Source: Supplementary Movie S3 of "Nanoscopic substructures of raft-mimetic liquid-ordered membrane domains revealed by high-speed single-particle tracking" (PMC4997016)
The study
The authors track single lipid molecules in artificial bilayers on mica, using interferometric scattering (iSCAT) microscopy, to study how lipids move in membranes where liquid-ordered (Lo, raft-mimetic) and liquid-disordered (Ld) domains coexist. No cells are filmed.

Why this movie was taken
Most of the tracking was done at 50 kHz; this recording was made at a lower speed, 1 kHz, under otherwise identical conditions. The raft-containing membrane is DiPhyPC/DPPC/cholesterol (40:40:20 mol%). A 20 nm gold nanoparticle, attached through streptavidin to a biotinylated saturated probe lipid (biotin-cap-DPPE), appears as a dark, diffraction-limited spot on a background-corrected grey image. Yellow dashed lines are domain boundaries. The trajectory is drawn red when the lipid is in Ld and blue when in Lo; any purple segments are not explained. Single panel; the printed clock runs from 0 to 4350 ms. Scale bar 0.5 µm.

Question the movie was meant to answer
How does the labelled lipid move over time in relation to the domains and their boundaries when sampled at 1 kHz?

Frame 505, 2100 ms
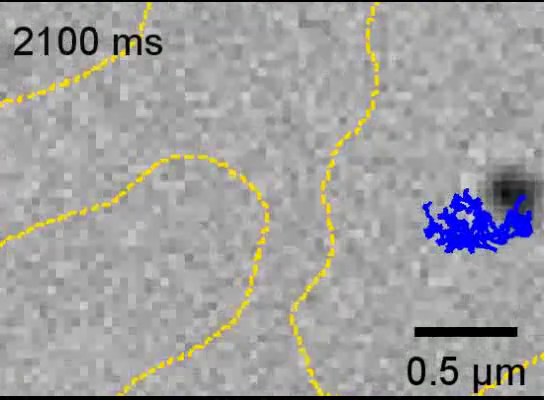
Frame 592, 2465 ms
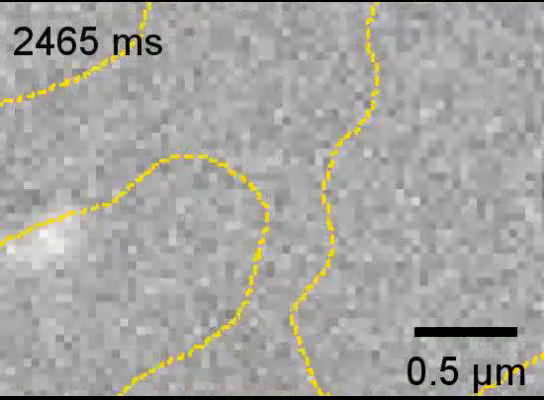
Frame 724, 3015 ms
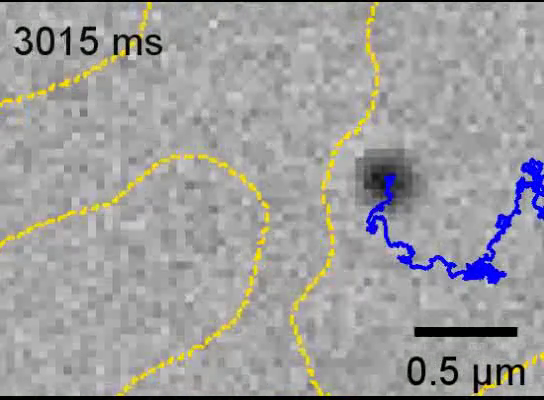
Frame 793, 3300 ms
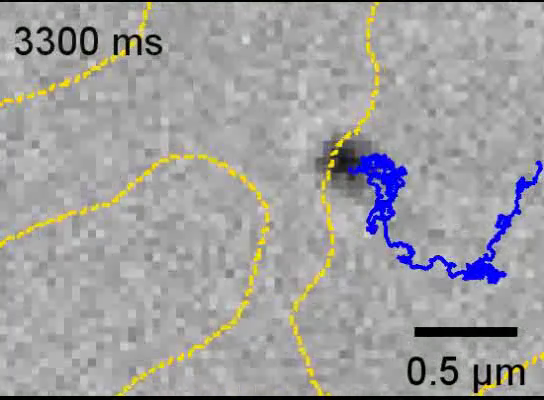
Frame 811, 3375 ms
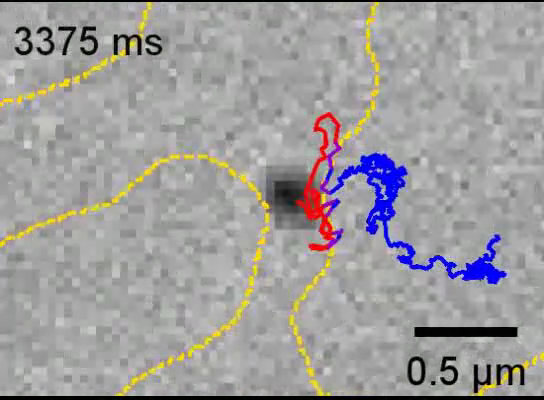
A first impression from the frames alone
Run-and-pause motion in Lo: near-Ld-speed runs alternate with stalls within one phase. Seen: between about 2485 and 2610 ms the lipid stays near the edge. It moves roughly 0.5 µm by 2735 ms, is almost unmoved at 2860 ms after filling a compact patch, then is about 0.6 µm away by 2985 ms along a thin, little-retraced track. All of this is assigned to Lo. Inference: a 0.6 µm net move in 125 ms corresponds to about 0.8 µm²/s. The Lo pace of about 0.1 µm²/s from the notes predicts about 0.22 µm rms, and a single such window would reach 0.6 µm well under 1% of the time. My note put this variability down to chance in one fluid phase, which now looks less comfortable. Candidate causes are nanoscale packing differences inside Lo (fast channels between tighter patches), the gold switching between one and several bound lipids, intermittent drag from mica or the lower leaflet, or an unmarked less-ordered strip. The identity of the molecule across the off-field gap is unproven, so a differently loaded probe is also possible. The windows were chosen after seeing the track, so chance is not excluded.

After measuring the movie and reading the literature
A gold-tagged lipid's sprint-and-stop is probably chance
Once in three visits to an ordered membrane patch, a gold-tagged lipid twice went about half a micrometre with a standstill between, but its individual steps stayed well below the speed seen in the disordered phase, so the pattern is best read as an uncommon run of random steps and not as switching between fast and slow states.

A saturated lipid carrying a 20 nm gold particle wanders in a liquid-ordered domain. Late in the movie it seems to sprint, stop and sprint again, and the reader proposed two kinds of motion in one phase.

What could not be tested comes first. There is one particle, no raw 1 kHz data and no fixed particle in view, so repetition and a brief stage jerk cannot be judged.

The movement is there, in 1 of 3 Lo visits. Net moves are 0.50, 0.01 and 0.61 µm in three successive 125 ms windows, and my track lies on the authors' trail.

The "near-Ld speed" is not there. A lipid in a fast channel should take longer short steps. In 2 of 2 runs, D from 5-10 ms steps is 0.105 (0.067-0.188) and 0.167 (0.107-0.299) µm²/s, against 0.53-2.13 in four Ld-side stretches. The larger figure comes from squaring one end-to-end displacement. The runs went far mainly because successive steps happened to align.

Is that more than chance? I compared all Lo visits with simulated single-D walks of matched sampling and error. Single measures give P=0.018 to 0.085; corrected over seven measures P=0.09. A scan for any stretch of distinct D finds none (P=0.28 in the last visit, 0.43 overall) and would detect 0.05/0.3 µm²/s switching in 97% of simulated tracks, weaker 0.05/0.17 switching in 78%.

Against this reading: in the last visit alone D at 100 ms is twice the step D (P=0.0017), the run-stall-run sequence has P=0.003, and the D intervals of the pause and second run do not overlap. All three were chosen after seeing the track. The two earlier visits, about 2 s, show no persistence and 0 of 15 disjoint windows reach 0.45 µm.

The controls are weak. Movie S2 shows nothing similar but is short. In Movie S1, 1 of 2 particles in a domain-free membrane shows excess variability of D, so such variability need not come from Lo structure, though both particles are slower than the paper's average.

The paper calls Lo motion above 1 ms Brownian and plots it to 50 ms (Fig S4). Its 0.6 ms, 32 nm traps cannot directly explain a 125 ms stall. Multivalently tagged GM1 does switch between free and confined motion, but here no change of state is detected.

I infer an uncommon, selected excursion of one slow walker. The cause is untested, and mild 100 ms heterogeneity in this track is not excluded.

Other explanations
1. Two modest mobility states in Lo, about 8%. For: 0.047 (0.030-0.084) vs 0.167 (0.107-0.299) µm²/s. Against: windows chosen afterwards; scan P=0.28 with power 0.78 for such a contrast; 1 of 3 visits.
2. Directed motion (stage or flow jerk, moving domain), about 8%. For: D rises from 0.075 at 5 ms to 0.20 at 100 ms in the last visit. Against: two directions with a standstill between. No fixed particle in view, so not excluded.
3. Gold switching between one and two bound lipids, about 4%. For: streptavidin allows it. Against: the supplement says saturated and unsaturated particles both diffuse fast on mica; predicts a change of D, which the scan does not detect.
4. Different molecule after the off-field gap: identity unproven; amplitude and width match and D differs by under 2 SE. It would not by itself give alternation. About 2%.
5. Unmarked Ld strip, about 2%: run D intervals stop at 0.30, below 0.53.
6. Tracking, clock or splicing fault, about 4%: track follows authors' trail; clock advances 5 or 10 ms per kept frame; no repeated kept frames.

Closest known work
Nearest: PMC4997016 (source, opened): same recording; Brownian Lo motion above 1 ms, sub-ms nano-traps. Left over: a 100 ms run/pause in one track, not established here.
PMC6226389 (passages opened): HMM finds free/confined switching of gold/CTxB/GM1 (on glass: 18 nm radius, 24 ms), attributed to particle and site. Same kind of intermittency; different probe, multivalent tag, shorter.
PMC5964363 (passages opened): gold tags slow lipids, motion stays free.
PMC11957375 (passages opened): broad mobility distribution in supported bilayers including phase-separated ones; no such single Lo track in the passages read.
PMC9463655 (abstract opening only): heterogeneous nanoscopic lipid diffusion in live cells.
Hsieh 2014 (multimobility diffusion) seen only as a reference, not opened.

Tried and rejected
Frame times from fixed formulas gave false signals (kurtosis 2.9 and 2.7, P<0.001; 5 ms D of 0.25-0.32), because the clock phase drifts against frame number; reading the printed digits brought kurtosis to 2.25, P=0.08. A check returned nothing; rerun as a check. My first report gave uncorrected P values; the corrected figure is a check.
S1 is an imperfect control: its two particles give D=0.42 and 0.15, below the 1.48±0.39 of Fig 1f, unexplained. S2 marker steps look anti-persistent (D10/D 0.50), cause not examined.
Side finding: S2's 300 nm bar seems three times too large. It gives Lo D=1.21; a 100 nm bar gives 0.134, matching Fig 2g and the bar of Fig 2d.

